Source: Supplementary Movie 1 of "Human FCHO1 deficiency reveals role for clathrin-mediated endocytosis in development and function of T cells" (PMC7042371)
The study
The authors found FCHO1 mutations in patients with immunodeficiency and test what the mutations do to the FCHO1 protein, which takes part in the early stages of clathrin-mediated endocytosis, and to cells.

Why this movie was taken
It is the wild-type condition of a live-imaging set that also includes mutant FCHO1. SK-MEL-2 cells (a human line) lacking their own FCHO1 were stably transduced with wild-type GFP-FCHO1 (green). They also carry RFP-tagged clathrin light chain A, made from one copy of its own gene (red). Confocal microscopy, one image per second. One field is shown in successive sections: green alone, then red alone, then both combined, so a change of colours is editing and the movie's running time is not continuous real time. A dotted square and an unlabelled scale bar are drawn on the frames; the purpose of the square and the length of the bar are not given.

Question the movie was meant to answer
Where are FCHO1 and clathrin in the cell, how does each signal change over time, and do the two signals coincide or not?

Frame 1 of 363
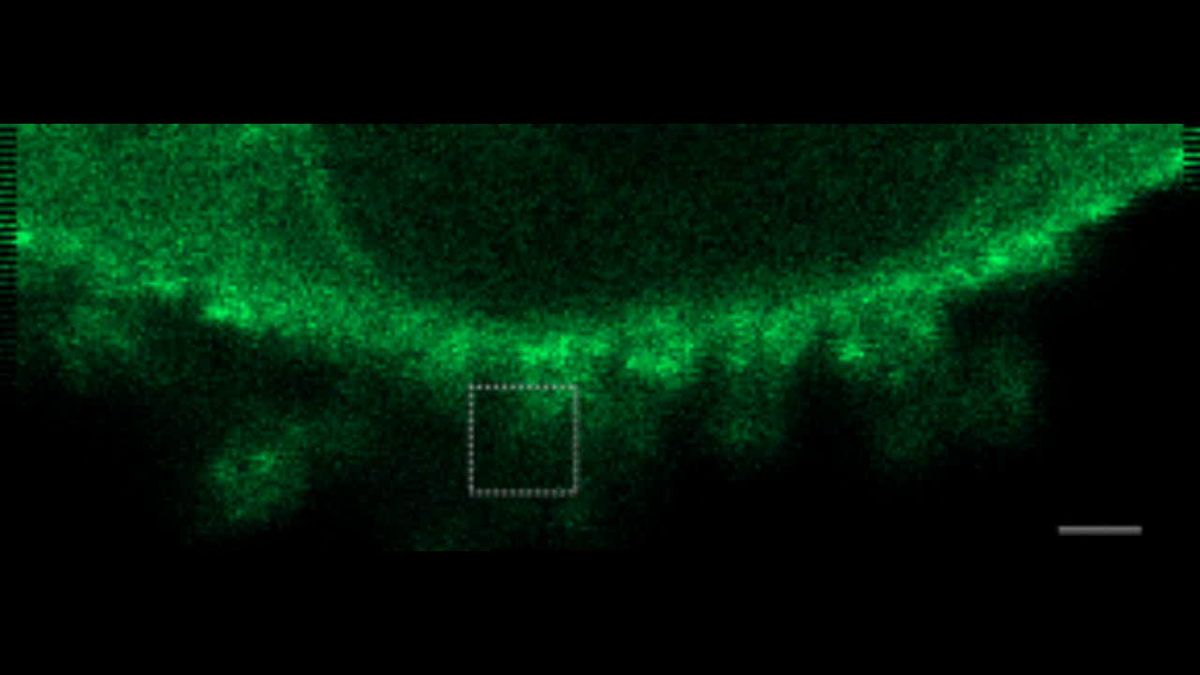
This is the edge of one SK-MEL-2 cell, where the plasma membrane continually takes in cargo through clathrin-coated pits. In other work, FCHO1 dimers bind PI(4,5)P2-rich membrane through their F-BAR domains, while their linker and μ-homology domain engage AP-2, Eps15 and intersectin. This helps AP-2 open and capture cargo, and AP-2 then recruits clathrin. A productive coat typically lasts tens of seconds to a couple of minutes, so one image per second can follow a site. With the cell's own FCHO1 absent, the GFP signal reports the wild-type replacement, and the experiment asks whether it gathers where clathrin, still at its native level, assembles.

At this first moment only GFP-FCHO1 is shown. Much of it is a diffuse cytoplasmic pool, largely excluded from the big, dark oval that is almost certainly the nucleus. FCHO1 is denser along the cell margin, in uneven patches and a few small bright clusters, which fits local recruitment to the membrane. Weakly labelled lobes extend beyond the margin, probably ruffles or blebs. Thicker cytoplasm or folded membrane could also brighten the rim, so a single image cannot establish these clusters as endocytic sites; their persistence and overlap with clathrin will be the test.

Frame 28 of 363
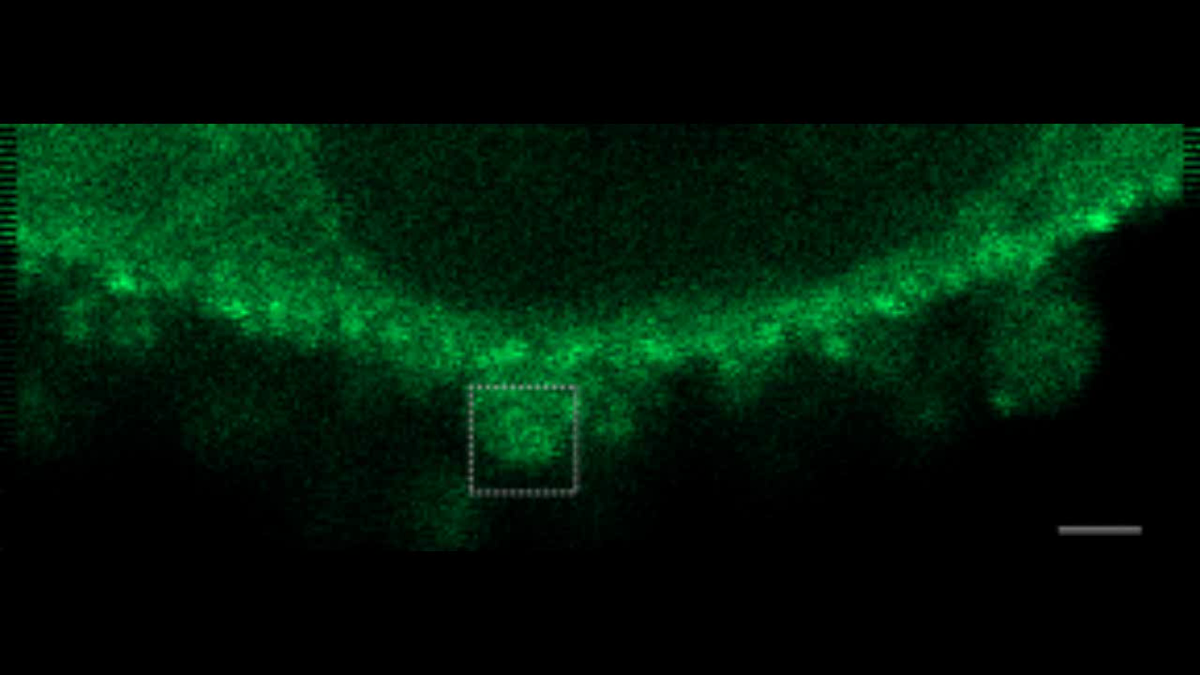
The cell is blebbing: new rounded protrusions swell from its margin while older ones shrink or fade. Little changes in the dotted square at first, then a small bulge grows within a few seconds into a rounded lobe filled with GFP-FCHO1. A larger, dimmer bleb balloons out farther along the margin over about the same time. This rapid rounding favours blebs over ruffles for these lobes. In other cells, cytoplasmic pressure drives such expansion where membrane separates from the actin cortex, and a rebuilt actomyosin cortex then retracts it. The older lobes fade gradually, though some may simply leave the focal plane.

Most FCHO1 entering the blebs is diffuse, so its arrival probably reflects inflowing cytoplasm more than coat assembly. Small clusters do stand out: one at the larger bleb's outer edge, and a brighter one on the cell margin nearby that persists through the later part of the interval. These are better candidates for endocytic sites, still untested against clathrin.

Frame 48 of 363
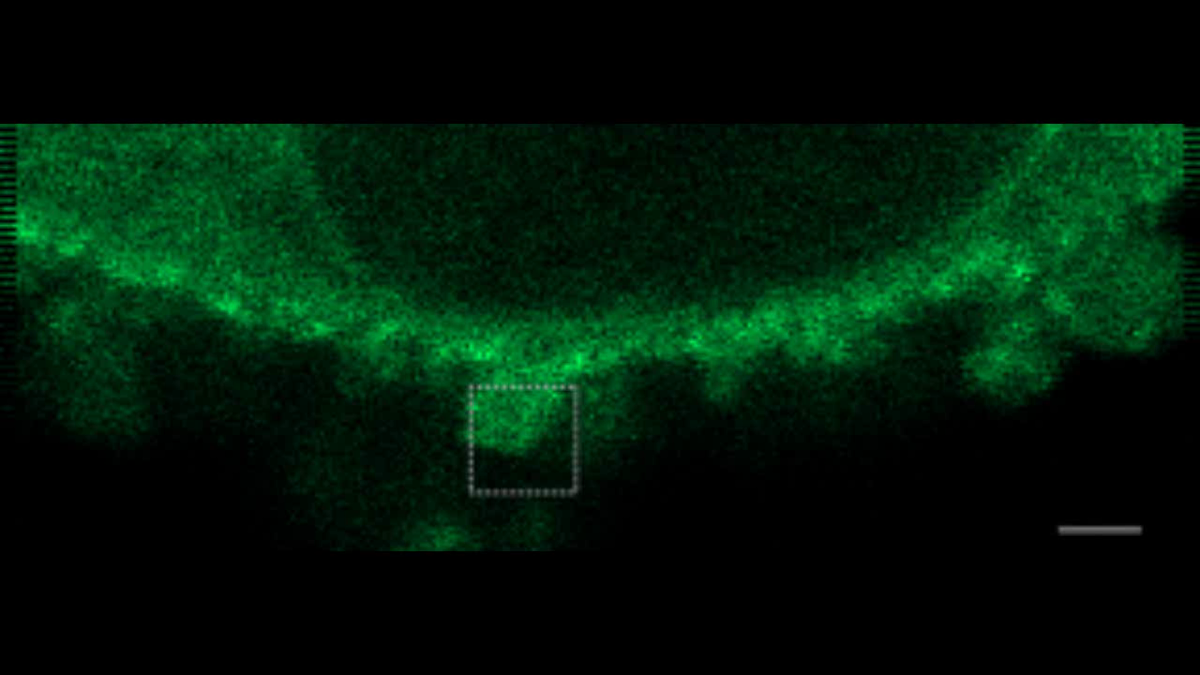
The cell keeps blebbing, and its blebs swell quickly but shrink slowly. A new one balloons beside the large bleb within a few images, then nearly stops growing. The older neighbour slowly shrinks while its GFP-FCHO1 becomes brighter and patchier. This fits cortex rebuilding and contraction in a retracting bleb, though actin is unlabelled. The brightening could be FCHO1 recruitment, or simply membrane and cytoplasm crowding into less space. The lobe in the square persists, shortening slightly.

The bright marginal cluster noted earlier ends up at the new bleb's base rather than travelling out with its expanding edge, then breaks up and fades. It may have stayed on membrane still attached to cortex, or just above or below this plane. Another cluster brightens where the two blebs meet the cell body and lasts through the later images. Such appearance and loss would suit coat turnover, but focal drift could mimic it, and clathrin is not yet shown.

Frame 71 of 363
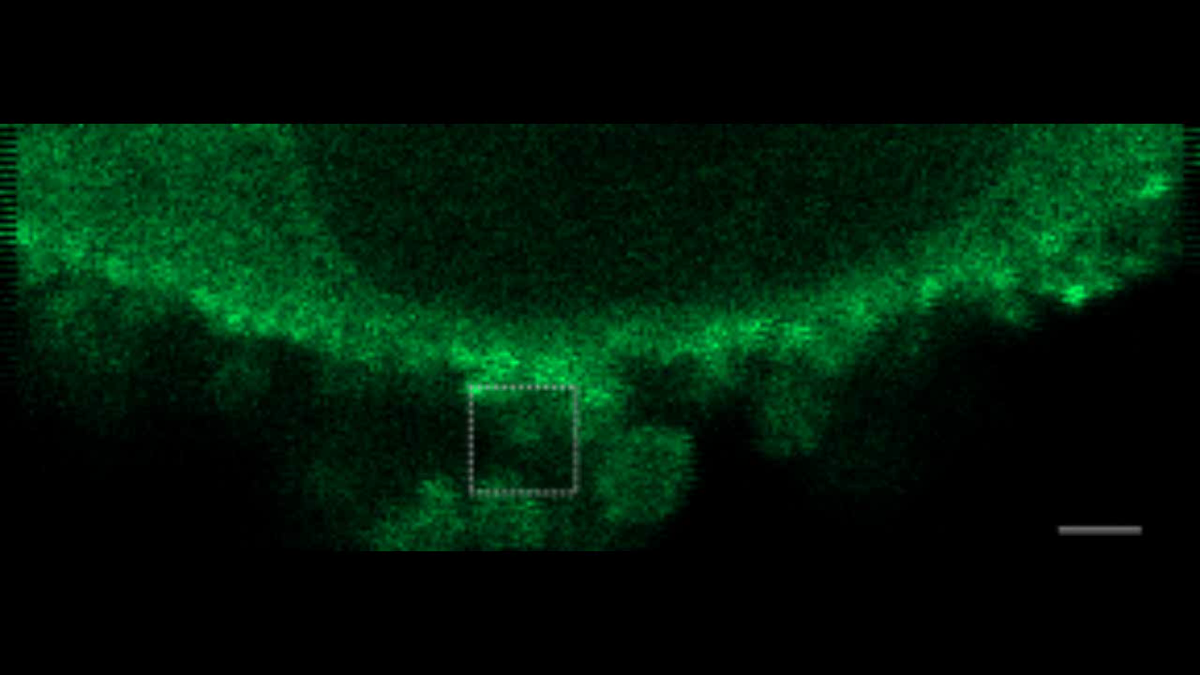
The cell is now pulling in several blebs while pushing out others, so its margin keeps remodelling without spreading overall. The lobe in the square collapses back to the cell edge, briefly brightening at its tip. The two neighbouring blebs also shrink, the larger one late in the interval, when GFP-FCHO1 condenses into bright clusters along its receding edge. Uniformly crowded cytoplasm would not readily give such discrete spots, so this looks more like FCHO1 concentrating on membrane. Retraction probably slackens and folds membrane; low tension favours coat formation in other cells, but folds alone could also make bright spots.

The cluster at the blebs' shared base lasts through most of the interval, then fades or merges as the edge reaches it, while one edge cluster persists. Beyond the square, new blebs fill with mostly diffuse FCHO1. Another first appears as a detached disc, probably joined to the cell outside this plane. Expanding blebs thus carry few clusters and retracting ones more; whether these hold clathrin remains untested.

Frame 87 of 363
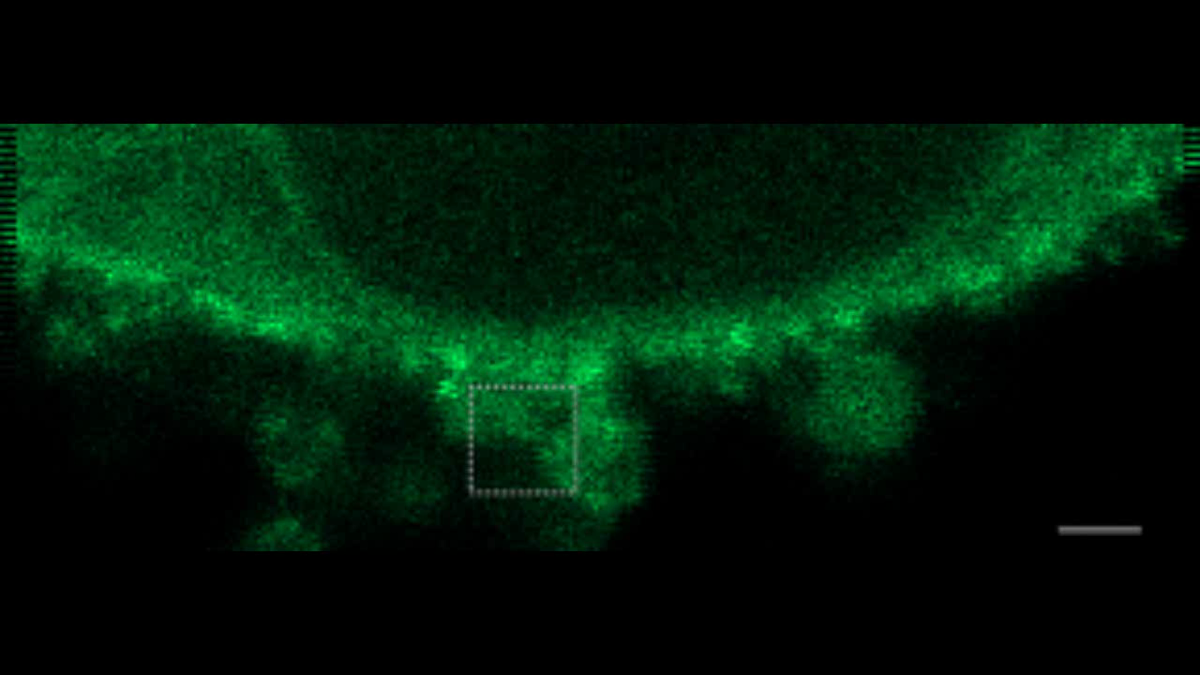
The cell keeps cycling its blebs, and FCHO1 follows the same pattern as before: diffuse in swelling blebs, patchier in shrinking ones. The bleb that looked detached becomes joined to the cell body by a broad neck, supporting the earlier guess that its connection lay outside this plane. It then narrows and draws inward beside the square, while GFP-FCHO1 turns uneven within it and a bright patch forms at its base by the end. Cortex contraction probably drives this, though crowded cytoplasm or folded membrane could add to the brightness.

Farther along the margin, a small bleb loses its outline as a dim neighbouring swelling becomes a large round bleb, evenly filled with FCHO1. A low bulge also spreads into the upper part of the square. At its flank, a compact FCHO1 cluster persists through the later images, making it a better coat candidate than the flickering margin spots. Several outlying lobes fade, by retraction or by leaving focus.

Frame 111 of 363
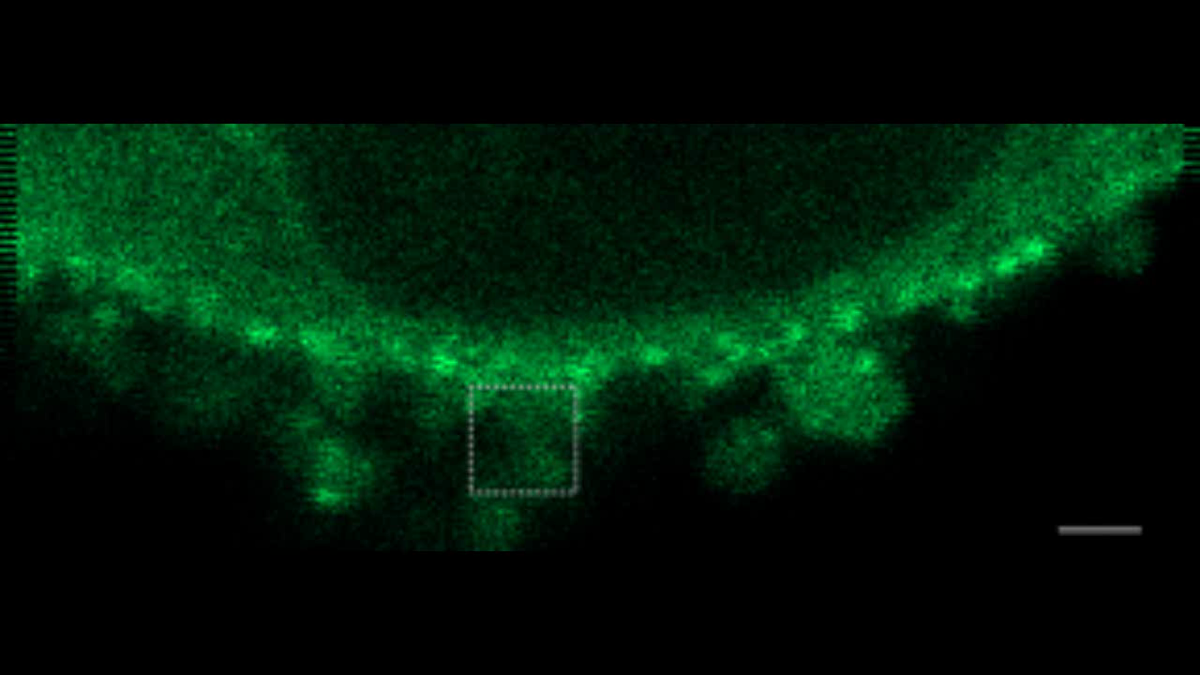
The cell is dismantling the bleb beside the square while its large round neighbour barely shrinks. GFP-FCHO1 disappears first from the retracting bleb's neck, leaving a bright distal remnant that shrinks and fades. That order is odd for simple withdrawal into the base, so the bleb probably tilts or contracts out of this plane, with crowding adding to the brightness. A lobe farther along also draws toward the cell and compacts, ending with a bright spot at its outer edge, again linking FCHO1 patchiness to retraction. The large bleb stays mostly diffuse, with one spot appearing late, while a dim, apparently detached disc swells beside it.

As the low bulge at the square subsides, FCHO1 at the margin resolves into more discrete clusters. One, on the cell edge between the square and the large bleb, persists for most of the interval; a brighter stretch also builds along the far margin. Persistence on relatively steady membrane suits endocytic sites better than bleb folds do, but clathrin must decide.

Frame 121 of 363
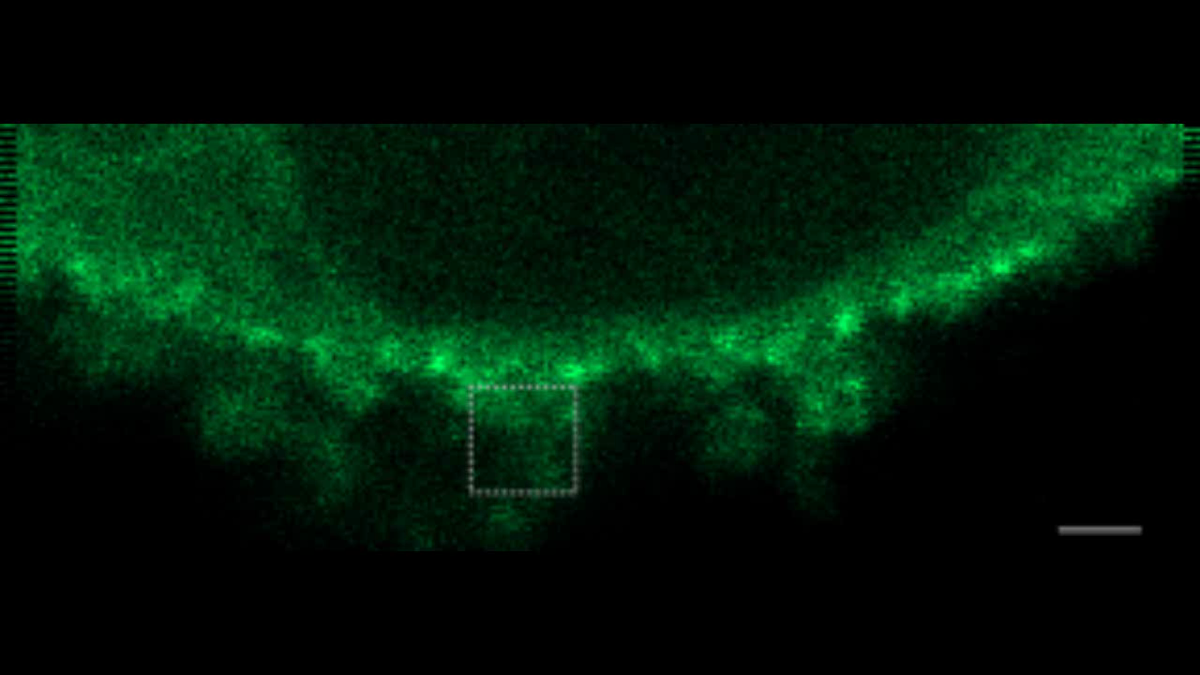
The cell now retracts the large round bleb that had barely been shrinking. The bleb loses its smooth outline and draws inward over the later images, while its evenly spread GFP-FCHO1 breaks into patches. A cluster at its base persists and brightens, suggesting FCHO1 gathers where the bleb rejoins the cell body, although folding membrane there could contribute. Meanwhile a dim protrusion appears between this bleb and the fading disc, then extends outward from the bleb's far side. It could be a new bleb or one moving into this plane.

Farther along the margin, the compacting lobe quickly loses its bright outer spot and fades to a thin streak, so that spot is a weak endocytic candidate. Its dim neighbour becomes denser and better defined.

Clusters on the cell edge flanking the square persist, but the one between the square and the large bleb largely fades. That mix of persistence and loss would suit coats at different stages, though focal drift remains possible and clathrin is still unseen.

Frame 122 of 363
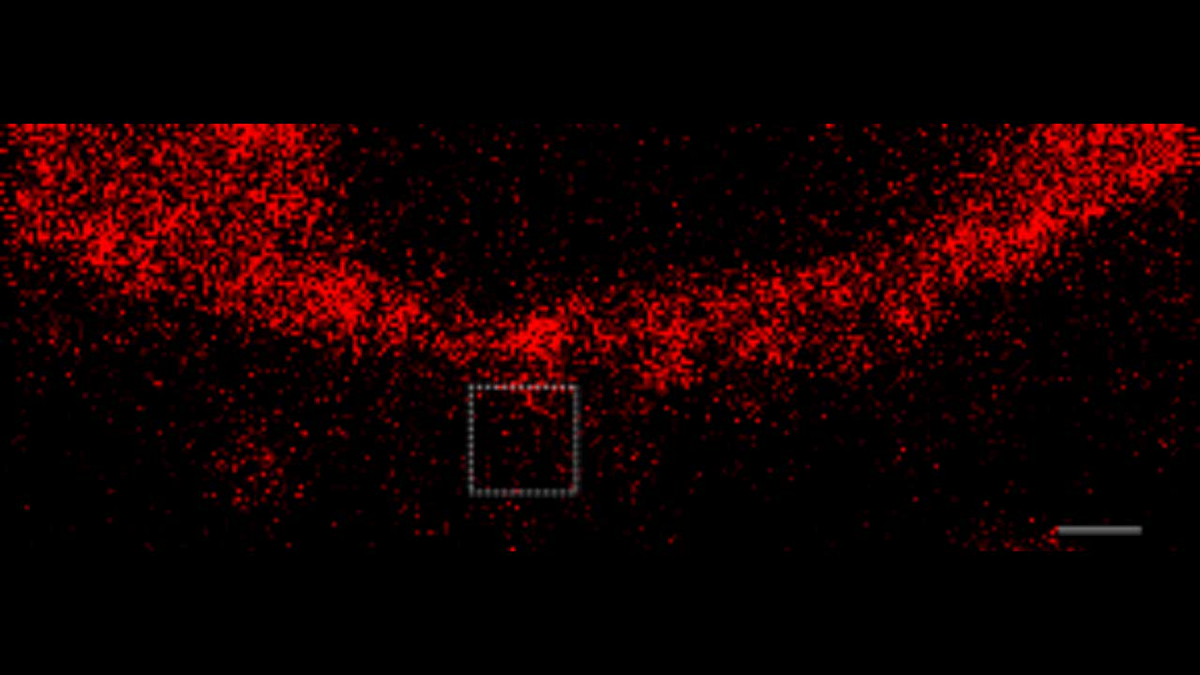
The movie now switches to RFP-clathrin alone, so nothing between these two images is a cellular response. The three sections are probably equal in length, so this image likely returns to the start and should be matched with the first GFP-FCHO1 image, not the last.

Clathrin light chain fills the cytoplasm between the nucleus and the cell edge and is sparse over the nuclear oval. Much of this is probably free triskelia, plus clathrin on Golgi and endosomal membranes, which would explain dense regions set back from the edge. Denser patches also lie near the margin, including one just above the square and another beside it. These could be coated pits, but the light chain, tagged at a single gene copy, is dim and grainy here, so one image cannot separate coats from noise or internal clathrin.

Outlying lobes hold only faint clathrin, so coats are not obviously abundant there. Persistence, then the combined section, must test coincidence with FCHO1.

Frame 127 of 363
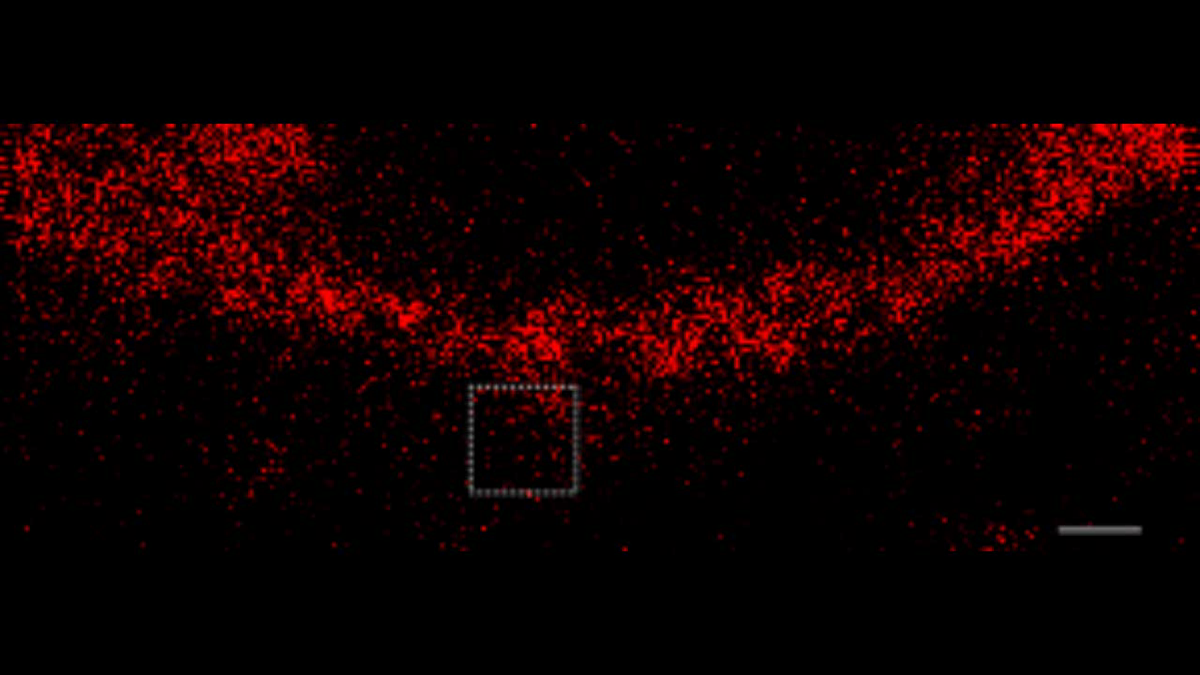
Over these few seconds, the cell holds several dense clathrin patches in place near its margin, so they are real structures rather than chance grain. The one just above the square, one beside it and one farther along toward the thick cytoplasm recur in every image, only changing outline. Five seconds is short against a coat's usual lifetime, so this steadiness fits coated pits but equally fits slow endosomes or clathrin-rich internal membrane. The patches are broad and ragged, so each may hold several pits or a larger organelle rather than a single coat.

Another patch, between the square and the far margin, becomes more distinct midway and then blends into its neighbours; a speck within the square appears once and is lost. Neither is convincing coat assembly. Clathrin in the thick cytoplasm loses about 30% of its signal in these five seconds, while GFP-FCHO1 there falls only a few per cent at the matching times. A loss this fast and this widespread is almost certainly bleaching of the RFP tag, not loss of coats, and it will make faint coats progressively harder to see. Clathrin remains sparse in the square.

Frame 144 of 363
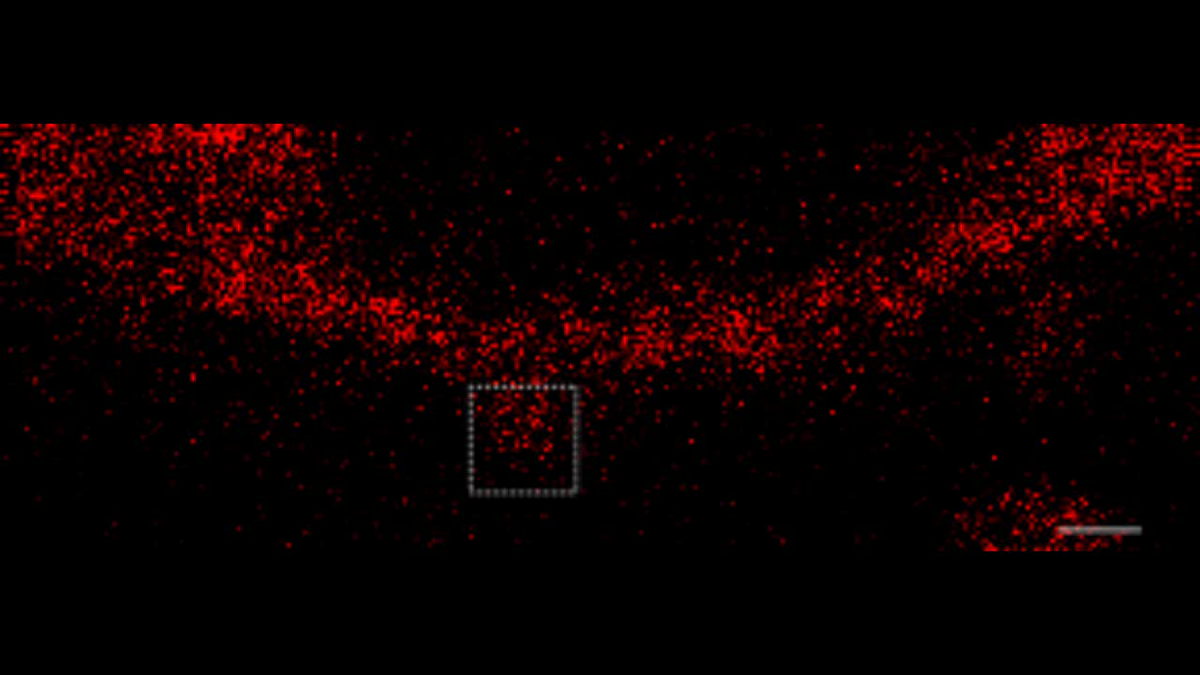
The cell pushes a bleb into the square, and clathrin enters with it. The square stays nearly empty of clathrin for most of the interval, then within a few seconds clathrin crosses its upper edge and spreads through the upper half as a loose, grainy cloud. The delay and speed match the bleb seen early in the GFP-FCHO1 section, which supports the idea that this section replays the same recording.

Clathrin shows no compact spot there, so it is probably free triskelia carried by inflowing cytoplasm; coat assembly usually takes longer. FCHO1 and clathrin sharing this bleb would therefore not by itself indicate a coat.

The dense patch just above the square loosens and thins, so it now looks less like a stable coat than I suggested. Its clathrin may have flowed into the bleb, though bleaching could contribute. The patch beside it persists with shifting outlines. Faint clathrin also appears beyond the margin farther along, probably in the larger bleb, while the outlying lobe enlarges and fills.

